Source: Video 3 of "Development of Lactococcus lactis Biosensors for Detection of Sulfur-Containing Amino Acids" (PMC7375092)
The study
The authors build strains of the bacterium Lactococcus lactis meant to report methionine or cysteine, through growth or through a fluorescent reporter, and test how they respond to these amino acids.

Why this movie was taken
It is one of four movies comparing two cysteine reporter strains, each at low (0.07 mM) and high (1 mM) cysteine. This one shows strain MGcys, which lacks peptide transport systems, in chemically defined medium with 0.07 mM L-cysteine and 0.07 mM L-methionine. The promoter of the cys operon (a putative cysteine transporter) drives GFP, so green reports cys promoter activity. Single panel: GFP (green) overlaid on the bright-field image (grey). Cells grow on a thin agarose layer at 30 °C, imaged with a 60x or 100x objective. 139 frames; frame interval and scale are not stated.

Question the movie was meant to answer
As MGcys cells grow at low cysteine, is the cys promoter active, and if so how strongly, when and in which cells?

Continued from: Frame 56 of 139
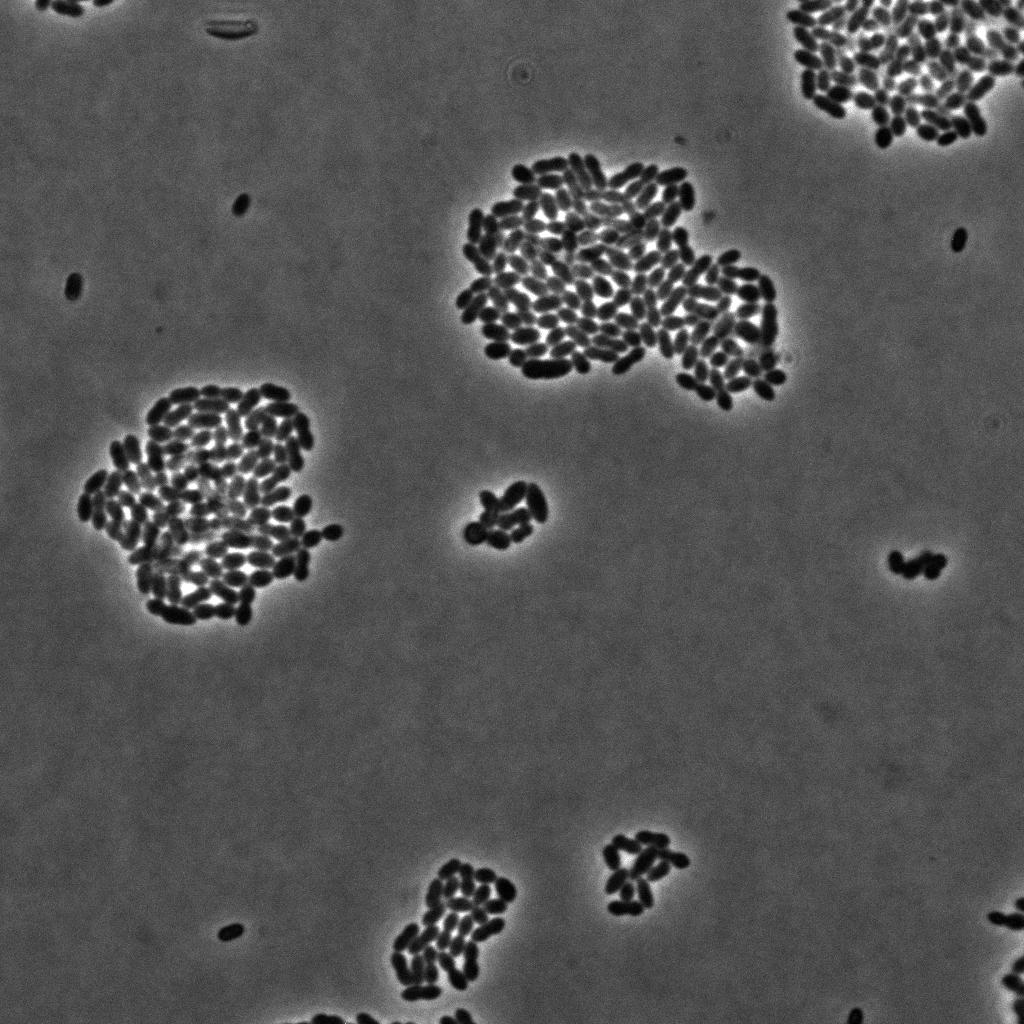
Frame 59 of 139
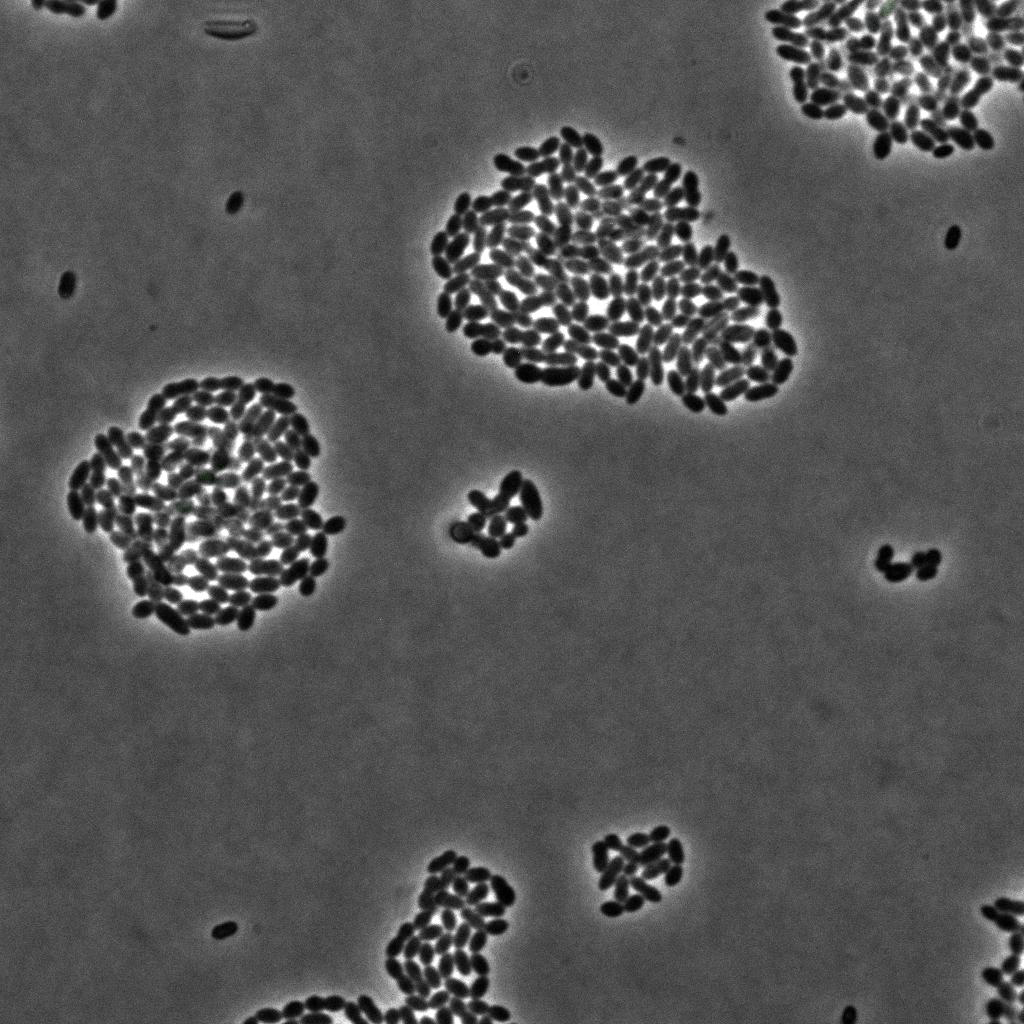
The first cys promoter output now becomes detectable: traces of GFP appear together inside two crowded colonies, the left one and the one meeting the upper edge of the field, while no other group shows any. In the left colony they lie in its densely packed middle, where overlapping cells add light. Crowded interior cells would probably feel nutrient depletion or acid first, although older lineage age or slow GFP maturation could also explain the timing. The signal barely clears the display floor, which may hide weaker output from earlier, so this dates visibility rather than induction.

Growth is already beginning to slow. Colony area had been rising 7 to 8% per frame, but over this interval it averages about 5 to 6% and falls lower still in the last frame. The fused colonies fill their lower notch, and the lower colony joins one growing in from beyond the field. On the left colony's flank, neighbours catch up with the protruding pair, drawing it back into the edge. The right-hand chain opens into a U.

In the central late-waking group, a rounded older cell becomes paler with a dark rim while its neighbours stay dense. It may be losing cytoplasm through wall failure, though tilting out of focus is possible.

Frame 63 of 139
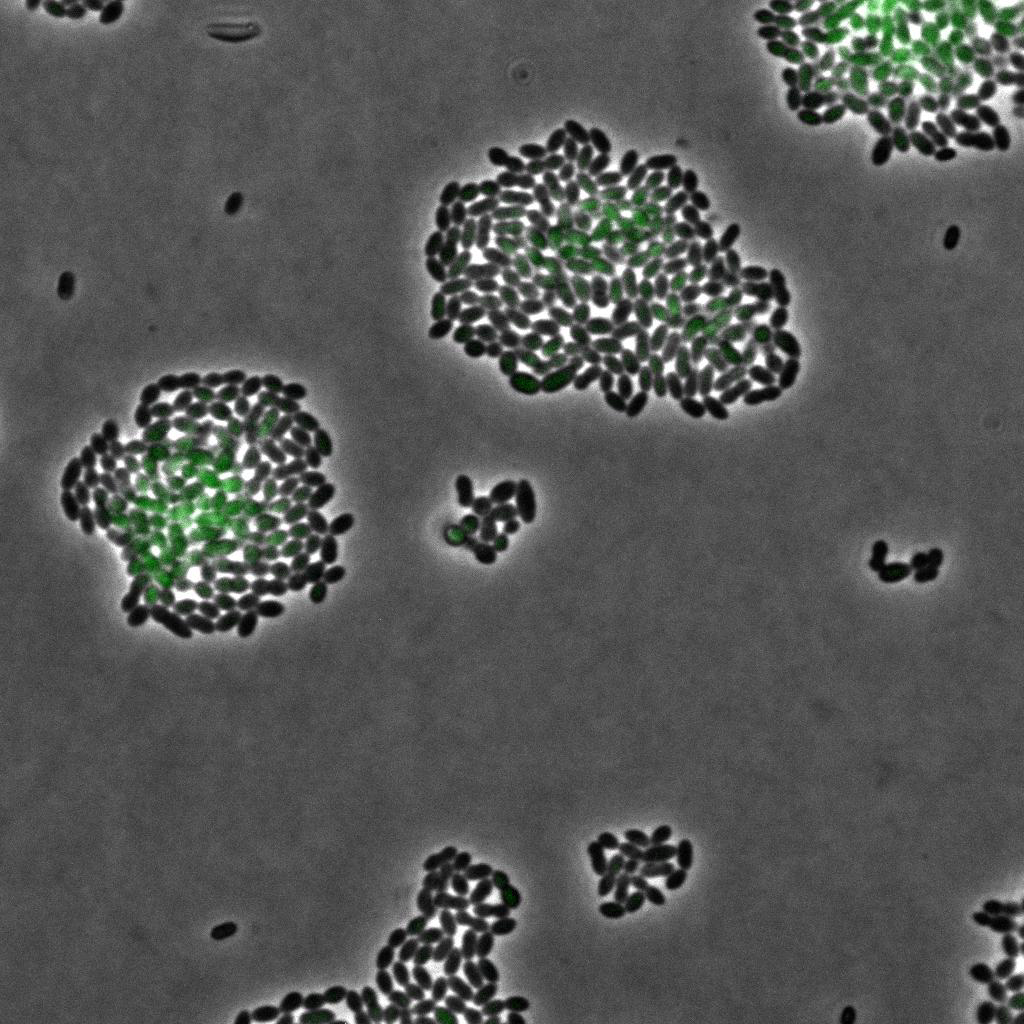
The cys promoter response is now plain: the faint GFP of frame 59 was real. The fused colonies follow the left and upper-edge ones at frame 60, and all brighten steadily. GFP stays strongest in colony centres and weak at most rims, as expected if crowded cells meet the inducing condition first, although overlapping cells also add their light there.

Growth brakes sharply at the same time. The colonies gain only about a tenth in area where their pace up to frame 56 predicted about a third, and even the small lower group barely gains cells. A field-wide shortage would explain both, and slower growth also lets GFP accumulate undiluted. The missing nutrient is not identified: in the companion movie listed as this strain at 1 mM cysteine, GFP also surges just as growth slows, so low cysteine alone cannot be inferred from this timing. Methionine, scarce in both movies, acid or another starvation signal may contribute.

By frame 63 several wide old cells glow faintly too, including two at the fused colony's lower edge and one in the right-hand chain, so crowding is not required. They probably dilute GFP less, or simply present more depth. The late group's pale cell also shows GFP, which argues against complete lysis. The four small singles stay dark, consistent with dormancy or death.

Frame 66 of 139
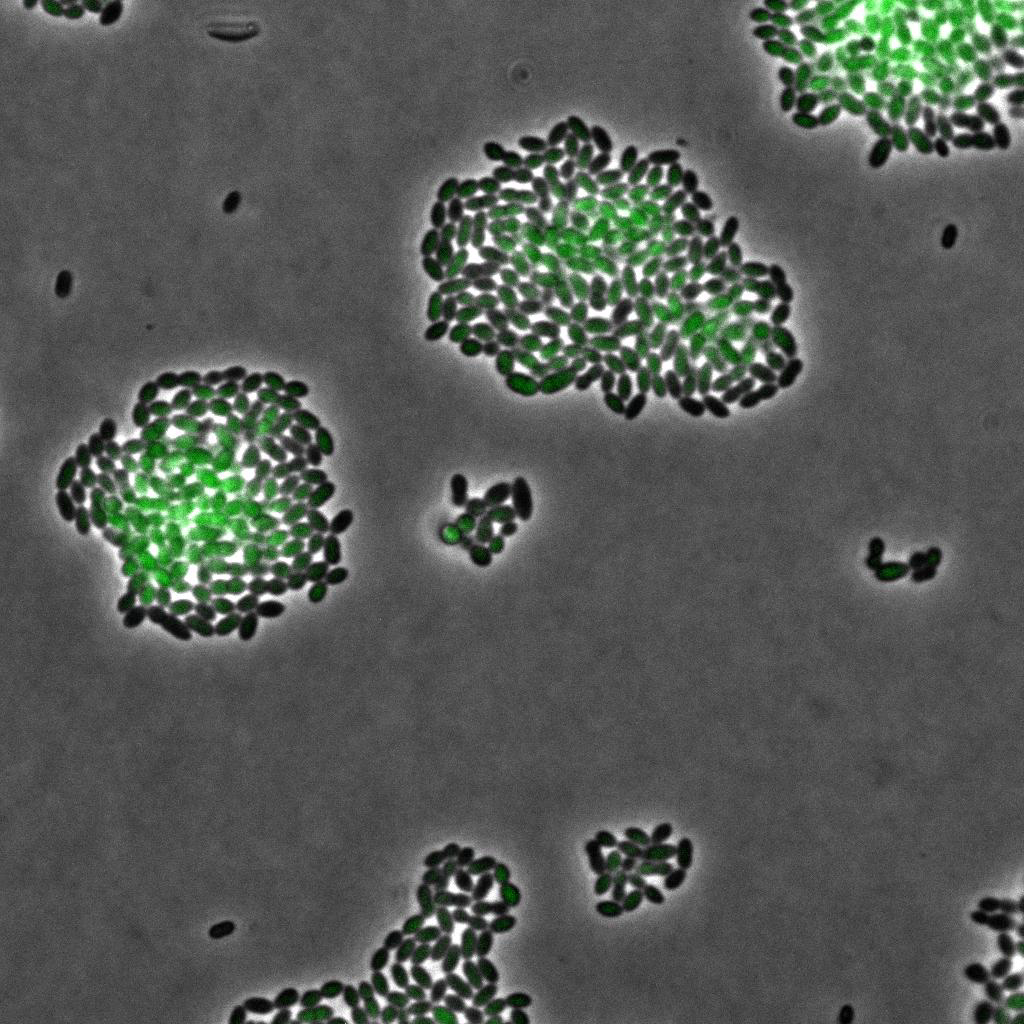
The cys promoter response now spreads from the crowded interiors to most of the population, while growth almost stops. GFP rises frame by frame in every large colony and becomes visible in many cells nearer the rims. The small lower group, at the edge of detection at frame 63, now glows faintly in several cells, and the right-hand chain's wide cell brightens. Even small, well-exposed groups responding a little later fits a nutrient shortage, or acid, spreading through the shared agarose and felt first where cells are densest.

Cells keep nearly the same neighbours and positions, with no clear new divisions, so reduced dilution alone cannot explain the rise: GFP must still be made, or earlier GFP is still maturing. Continued synthesis does not require amino acids to remain outside, since subpopulations of stationary lactococci can make protein without a nitrogen source (PMC8719527).

In the late group, the pale cell and small neighbours brighten while the wide cell stays dark, so large size or age does not by itself predict output, as I suggested earlier. The inert singles stay dark, ruling out a general background rise.

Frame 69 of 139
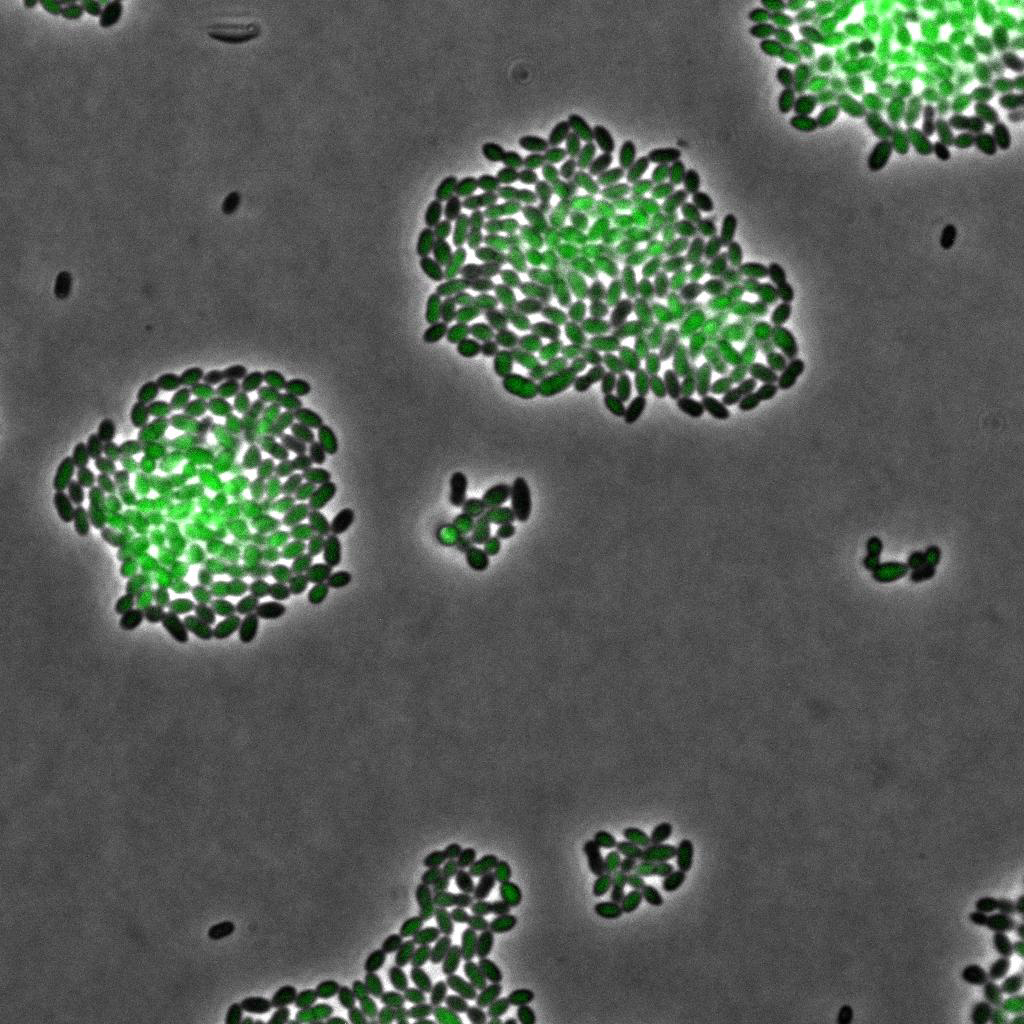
The arrested population keeps building up cys promoter output: GFP rises further in every colony, while cells hold nearly the same places and the outlines barely move. With little growth left to dilute it, this gain must come from continued synthesis or maturation of earlier GFP. The cells probably still scavenge or recycle some amino acids, enough to make reporter but not enough biomass to divide.

Colony centres stay ahead even as more rim cells and the small lower group brighten, consistent with earlier induction there, plus some added light from overlapping cells. Neighbours still differ: dim cells sit beside bright ones at the left colony's edge, and in the right-hand chain the wide cell far outshines its relatives. In the late group, the wide cell and the upper cell remain dark beside glowing neighbours, so individual physiology matters as well as local supply.

The group's rounded pale cell still retains GFP, arguing against complete lysis, although its paleness may exaggerate its signal. The four singles remain dark.

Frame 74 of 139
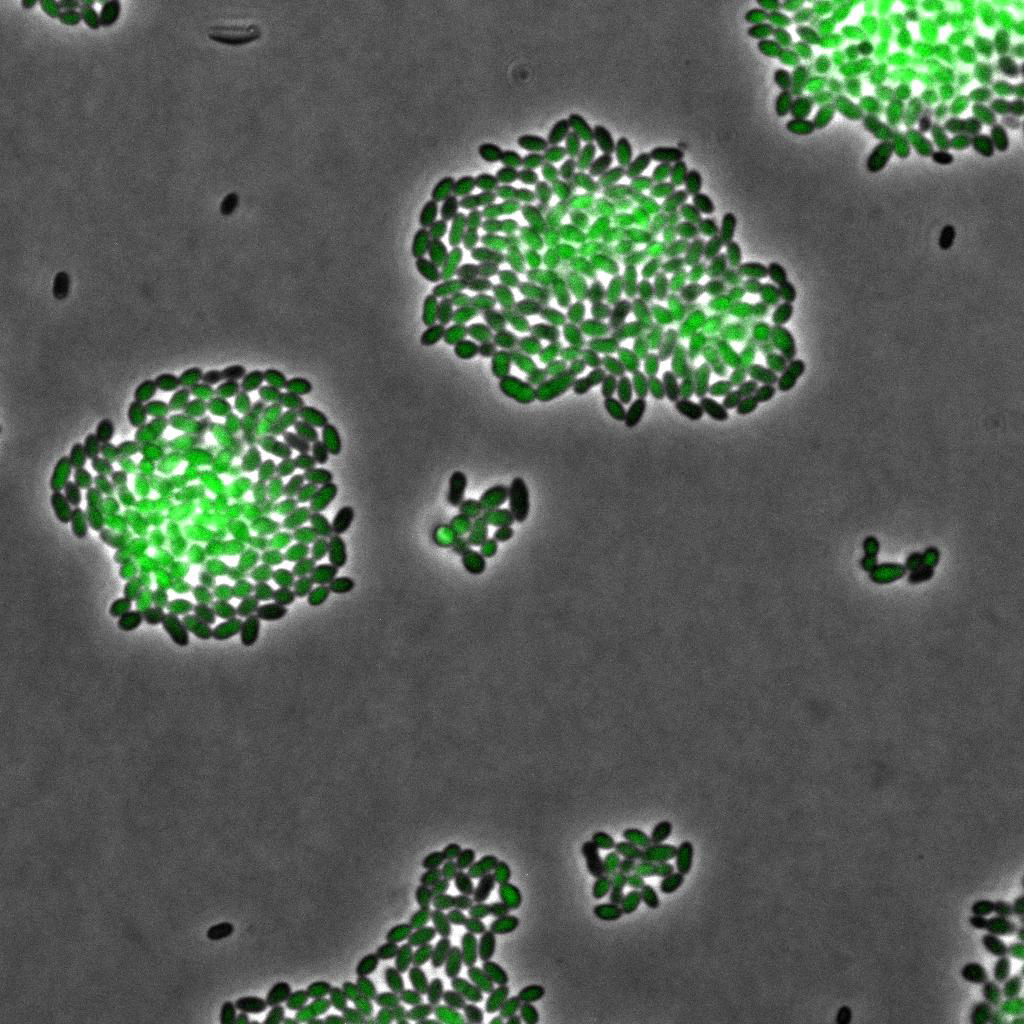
The MGcys cells keep adding cys-driven GFP in near-arrest, but the rise now looks gentler: the large colonies gain about a quarter to a third over five frames, after more than doubling in the previous five. Reporter synthesis is probably slowing as sulfur and other amino acids run down, although the brightest centres may be near the display limit, which would hide further gains.

Growth has not stopped entirely. The large colonies' outlines creep outward by about 3%, so a little biomass is probably still being made, or packed cells are relaxing. No clear new divisions appear.

The response remains uneven. The late group's wide and upper cells only now reach a trace of GFP, about a tenth of that in the nearby pale cell, and a few greyish cells inside the left and fused colonies stay dim among glowing neighbours under presumably similar supply. These may be metabolically inactive or leaking, rather than better fed. The four singles stay dark, while the late group's pale cell keeps its GFP, so its envelope probably still holds.

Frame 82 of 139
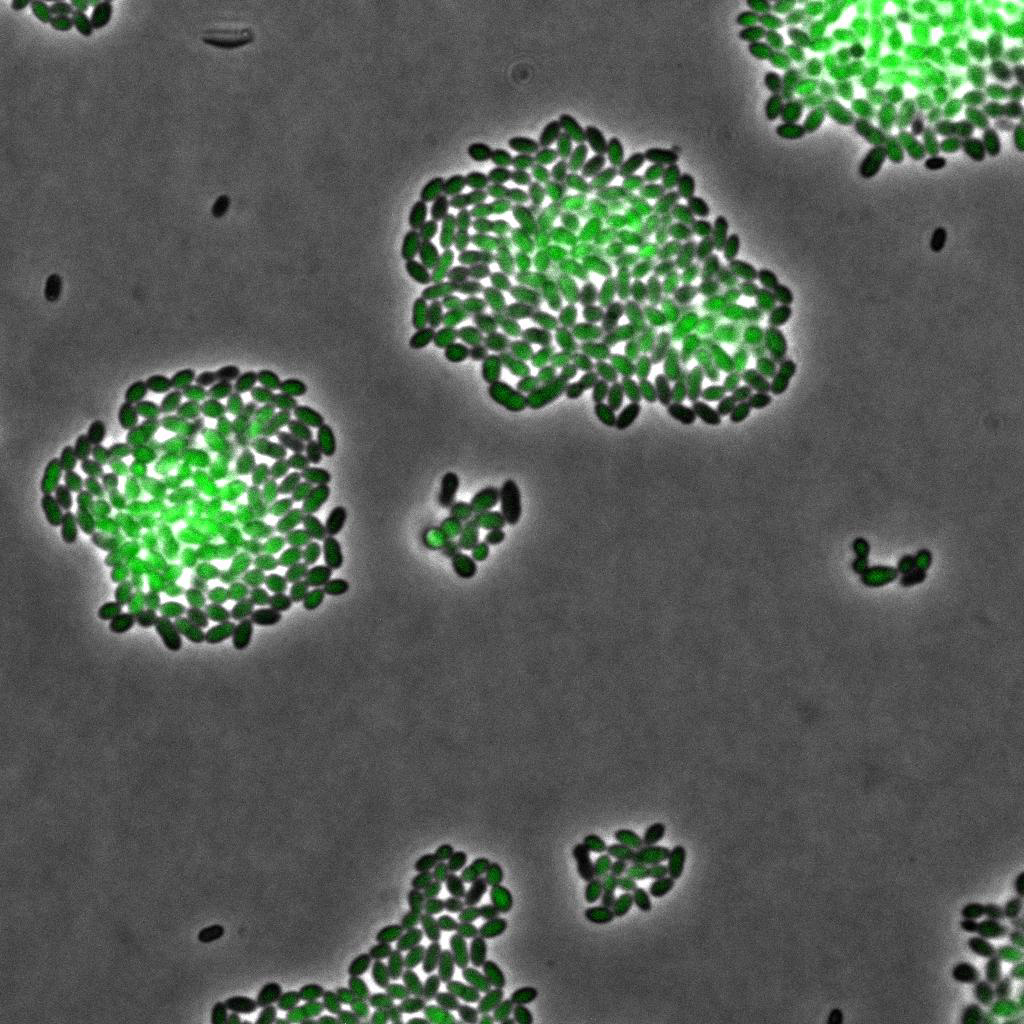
The MGcys population passes the peak of its cys-driven GFP in this interval: signal tops out around frames 76 to 77 in every group, then begins to fall. By frame 82 the large colonies' centres have lost about a tenth or less from their peak and the small exposed groups more, about a sixth to a quarter, although subtraction of a display floor exaggerates loss in dim cells. Because bright centres and dim small groups turn over together, display saturation cannot explain the turn.

Growth is essentially arrested. Colony outlines gain only about 2 to 3%, neighbours keep their places, and I see no clear new divisions. With almost no dilution, a fall means that new synthesis no longer keeps up with bleaching, acid quenching or slow turnover. Probably amino acids or energy are now too scarce to make much reporter, even if the demand signal stays on, so the level no longer tells whether the promoter is firing.

Cell-to-cell differences persist: the late group's wide and upper cells hold only a trace and the visible singles remain dark, while its rounded pale cell still glows brightly.

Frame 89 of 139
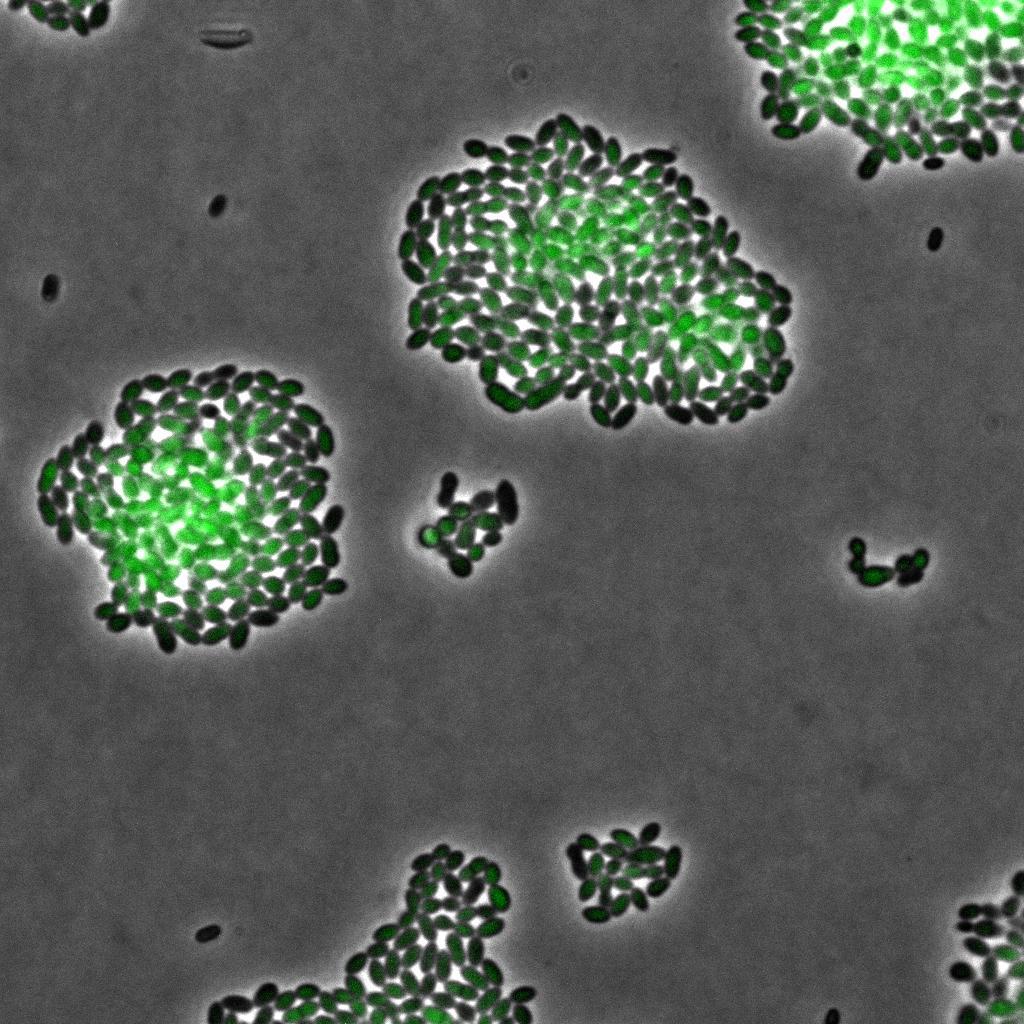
The arrested MGcys population is now clearly losing cys-driven GFP: the left and fused colonies drop by about a quarter to nearly a third in seven frames and the small exposed groups by more, while outlines and neighbours barely change and I see no clear divisions. Without growth to dilute it, the loss probably means new synthesis no longer offsets bleaching or proteolysis. Cytoplasmic acidification could contribute, since lactococci make lactic acid and only the deprotonated form of GFP fluoresces (PMC8719527), so this need not mean the sulfur demand has eased.

Some cells also fail individually. Near the left colony's upper edge, a fluorescent cell abruptly turns small, dense and dark by frame 83 and stays so. Sudden membrane failure would explain this, through lost turgor and GFP leakage or acid quenching. It now resembles the inert singles, favouring death for them too. In the late group, a bright cell beside the wide cell turns grey and loses its GFP within one frame, between 86 and 87, more like leakage of its contents.

Neighbours that made similar amounts of reporter are therefore beginning to diverge through loss of single cells.

